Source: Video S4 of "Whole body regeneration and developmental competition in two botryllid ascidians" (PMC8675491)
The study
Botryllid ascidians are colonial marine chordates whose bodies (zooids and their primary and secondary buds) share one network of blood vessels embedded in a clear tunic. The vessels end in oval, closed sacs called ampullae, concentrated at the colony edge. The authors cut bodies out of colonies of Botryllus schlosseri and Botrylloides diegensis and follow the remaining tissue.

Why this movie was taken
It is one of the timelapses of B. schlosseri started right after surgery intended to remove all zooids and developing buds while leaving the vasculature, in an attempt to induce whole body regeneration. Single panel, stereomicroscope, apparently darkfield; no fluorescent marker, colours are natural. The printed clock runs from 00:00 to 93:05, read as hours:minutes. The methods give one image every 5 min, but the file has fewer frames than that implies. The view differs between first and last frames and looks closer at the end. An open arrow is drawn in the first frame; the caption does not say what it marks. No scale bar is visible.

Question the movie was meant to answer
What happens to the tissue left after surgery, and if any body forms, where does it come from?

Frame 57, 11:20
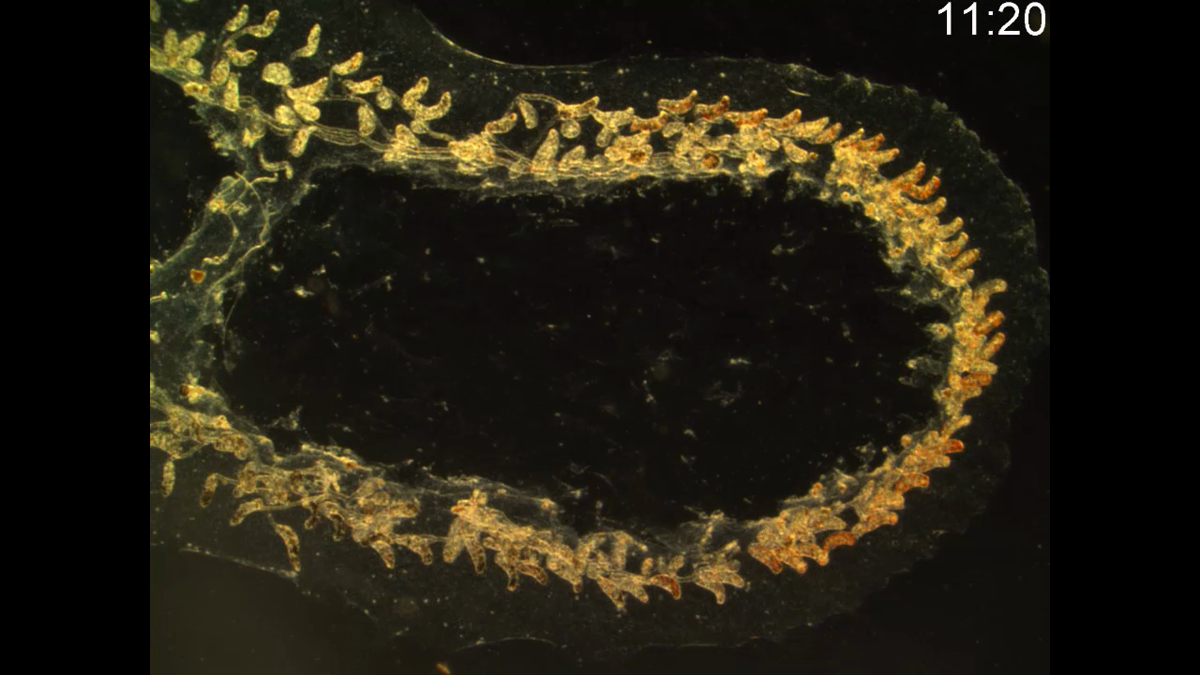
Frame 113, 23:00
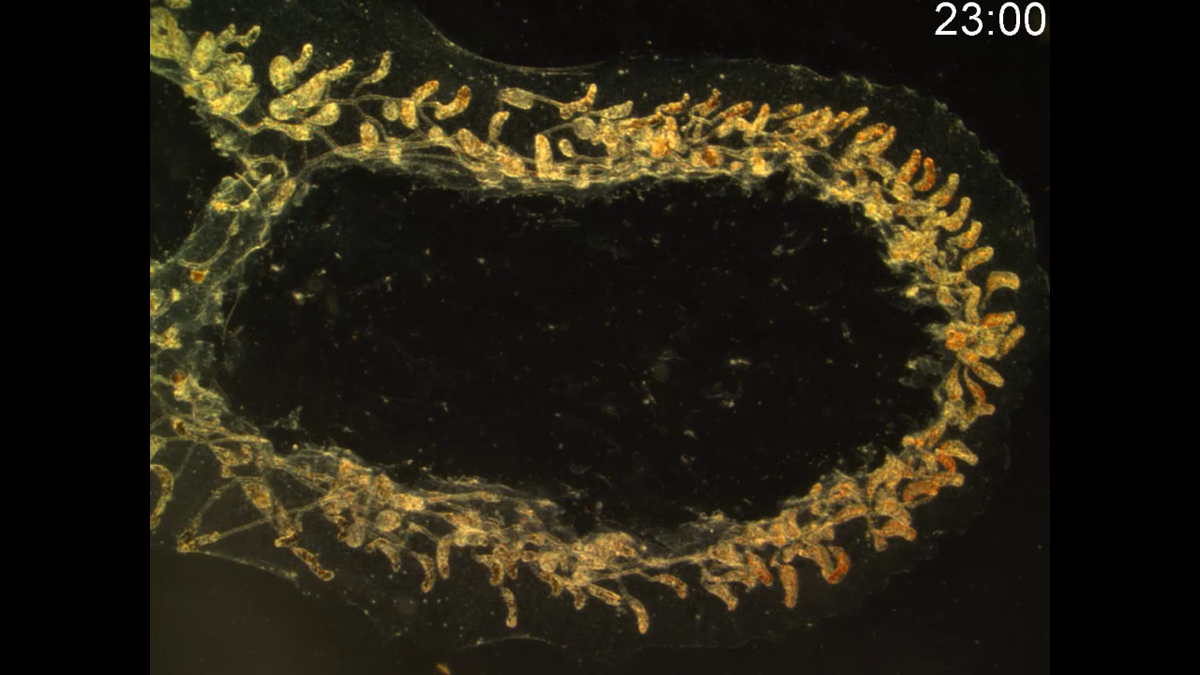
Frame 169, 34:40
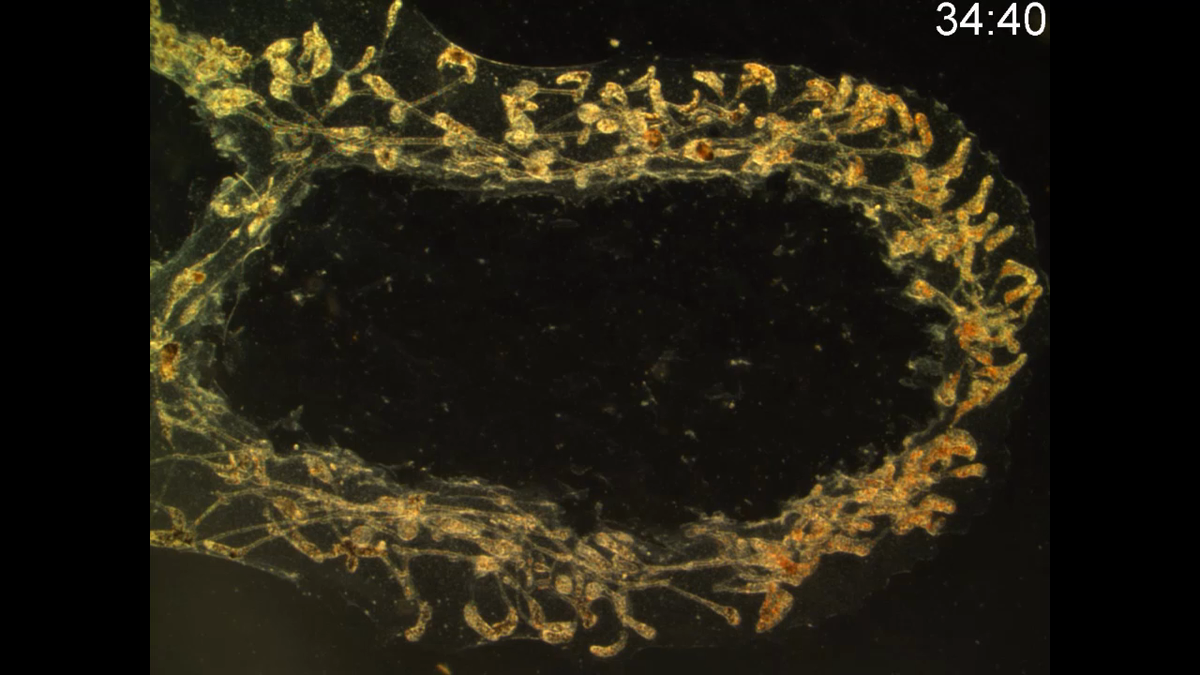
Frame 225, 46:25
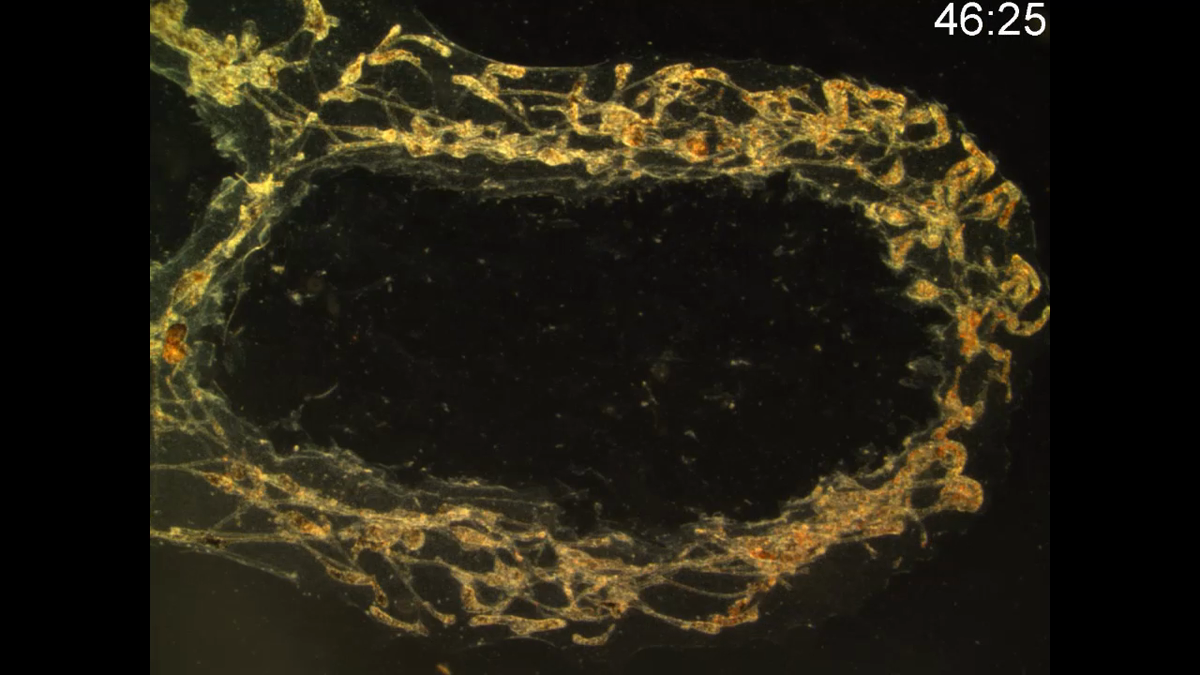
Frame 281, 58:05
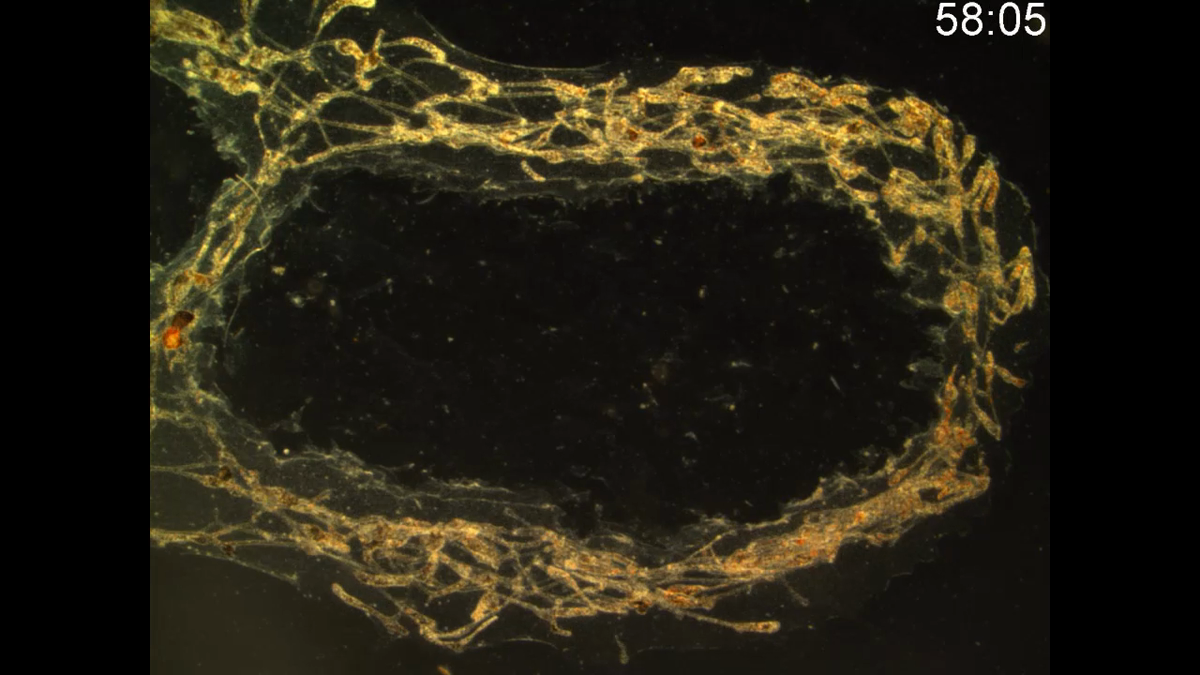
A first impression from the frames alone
Two other rim remnants round up and stay alive but do not grow: possible losing competitors of the bridge body. Seen: in the first hours pigmented streaks lie along this rim, and by about 07:35–10:20 compact rounded pigmented patches stand there, much as the arrowed streak rounded up. Two such patches persist to 60:10 with a dark core and paler rim, change size repeatedly and show no lasting growth. Continuity from streak to patch is not certain. Inference: they may also be bud or body-wall scraps, so one remnant would hold several candidates of which only the one at the vessel-rich bridge grows. Unequal starting size, poorer blood supply or suppression by the growing body could each explain this. Pigment-filled vessel swellings remain a serious alternative.

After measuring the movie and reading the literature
Two leftover scraps round up, pulse, then stall
In one sea squirt colony stripped of its bodies, two pigmented scraps on the cut edge rounded up, came to swell and empty together, roughly doubled in pigmented area and then stopped growing, while a third scrap became the new body; whether the third one held them back was not tested and cannot be told from the movie.

The decisive tests (sections, blood-flow tracing, cutting the link to the winner) cannot be run on this movie, so tissue identity and competition remain untested. What follows rests on two patches in one colony.

After removal of its bodies, this Botryllus colony kept pigmented scraps on the cut rim. The arrowed one, W, becomes the new body. Two others, A and B, lie on the upper flank. Both can be followed by eye to elongated, dark-cored streaks on the inner cut edge, clear by frame 4. They shorten into round patches by frames 25-40, as W does. Back-tracking does not end at ordinary ampullae, though a cut vessel stump remains possible.

The claim of no growth needs correcting. Pigmented area roughly doubled in both between frames 40-70 and 170-190 (149 to 305 px; 149 to 355 px), after which neither shows a significant trend, A leaning down and B up. W, measured the same way, rose from 61 to 899 px. W's early pale tissue is not counted, so its true starting size is unknown.

The repeated size changes are real. From frame 140 A and B brighten together (r 0.83, 0.89), not with image brightness. Before frame 100 the link is weak (0.22), and one neighbouring control spot shared B's rhythm for a time (0.48). Antiphase with the right-edge ampullae appears only after frame 200 (about -0.6). Colony-wide slow vascular contraction is published (PMC9720745), so the natural inference is that A and B are chambers open to the blood. Pulsing suggests connection; it does not identify buds. An isolated ball in intact colony S1 hardly fluctuates.

Most likely they are bud or zooid scraps. The paper reports that a partial primary bud never makes a body (0/20), while a secondary bud alone succeeds in 48%; A and B could simply lack a viable secondary bud. B's dark core plus pale sac at frames 146-200 looks like W at frames 141-169, but no layers or heart are visible. Plugged vessel swellings are a serious rival: fully cleared S3 also gave recurring reddened patches.

The stall coincides with W's take-off at about 31-39 h, but published losers stall only after their hearts beat, and A and B leave view at frame 292.

The source paper already reports overlooked remnants in this very movie and, elsewhere, one-winner competition; the passages retrieved do not mention these two patches. This is a small instance of a known kind.

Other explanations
1) Losing secondary buds suppressed by W (about 15%). For: the paper shows such competition through shared blood (N = 3 with three buds, N = 3 with two); the stall falls about when W takes off; A leans to shrinkage. Against: published losers grow with the winner until the heart beats, then are resorbed; A and B stall at about 31-39 h while still tiny; B does not shrink in view; no link between A/B and W rhythm at 140-200. One coincidence in one colony is not suppression.
2) Pigment-packed vessel swellings or sealed stumps of vessels that fed a zooid (about 27%). For: they fill and empty like vessel chambers; an orange right-rim swelling (about 975,316) is also in phase and visibly changes within the vessel mesh; recurring reddened patches in S3; vessel pigmentation rises after surgery. Against: discrete dark-cored streaks on the inner cut rim from the start. Not excluded.
3) Secondary buds, perhaps damaged, failing alone (about 10%): the paper reports 6% success for fragmented and 48% for intact secondary buds. Not separable from rival 1 here.
4) Inert pigment ball as in S1 (under 4%): against, A and B fluctuate strongly and move with the vessels.
5) Lamp, focus or exposure artefact (under 2%): against, correlation with image mean is negative.

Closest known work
PMC8675491 (opened, source) is nearest: same operation, several remnants, one winner. What is left as new: 2 small unidentified scraps in Video S4 that round up, fluctuate in phase and stall at about 31-39 h; published losers are identified secondary buds that reach a heartbeat first. 
PMC9720745 (opened, passages): the B. schlosseri vascular network contracts slowly and synchronously, about 0.011-0.013 Hz, ampullae 5 mm apart in phase. This plausibly explains the shared filling, so the pulsing itself is not new; it recorded ampullae in colonies with zooids. The movie's frame interval is too long to measure that period. 
PMC8882763 (opened, searched passages only): onset of whole-body regeneration in B. schlosseri; my search terms brought up nothing on stalled remnants. 
B. leachii vascular-bud competition is cited by the source paper, not opened.

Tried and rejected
Rejected: ordinary ampullae as the source (back-tracking ends at rim streaks); lamp or exposure flicker; repeated frames. 
Came out against or weak: no A/B synchrony with W at 140-200 and only 0.35 later; A-B synchrony only 0.22 before frame 100; control c4 correlated with B at 0.48 in frames 100-200; antiphase with right-edge ampullae absent at 140-200; the blob detector is not specific, marking many orange ampullae in the main movie and 5 of 16 S3 frames, 3 near one place. My earlier wording that no S3 spot recurred was wrong. 
Right-rim orange swelling considered as a third candidate and dropped because it changes within ordinary vessel mesh. A third orange lump at about (765,165) was seen at the start but not tracked. Three tailored literature searches gave nothing nearer than the source paper.

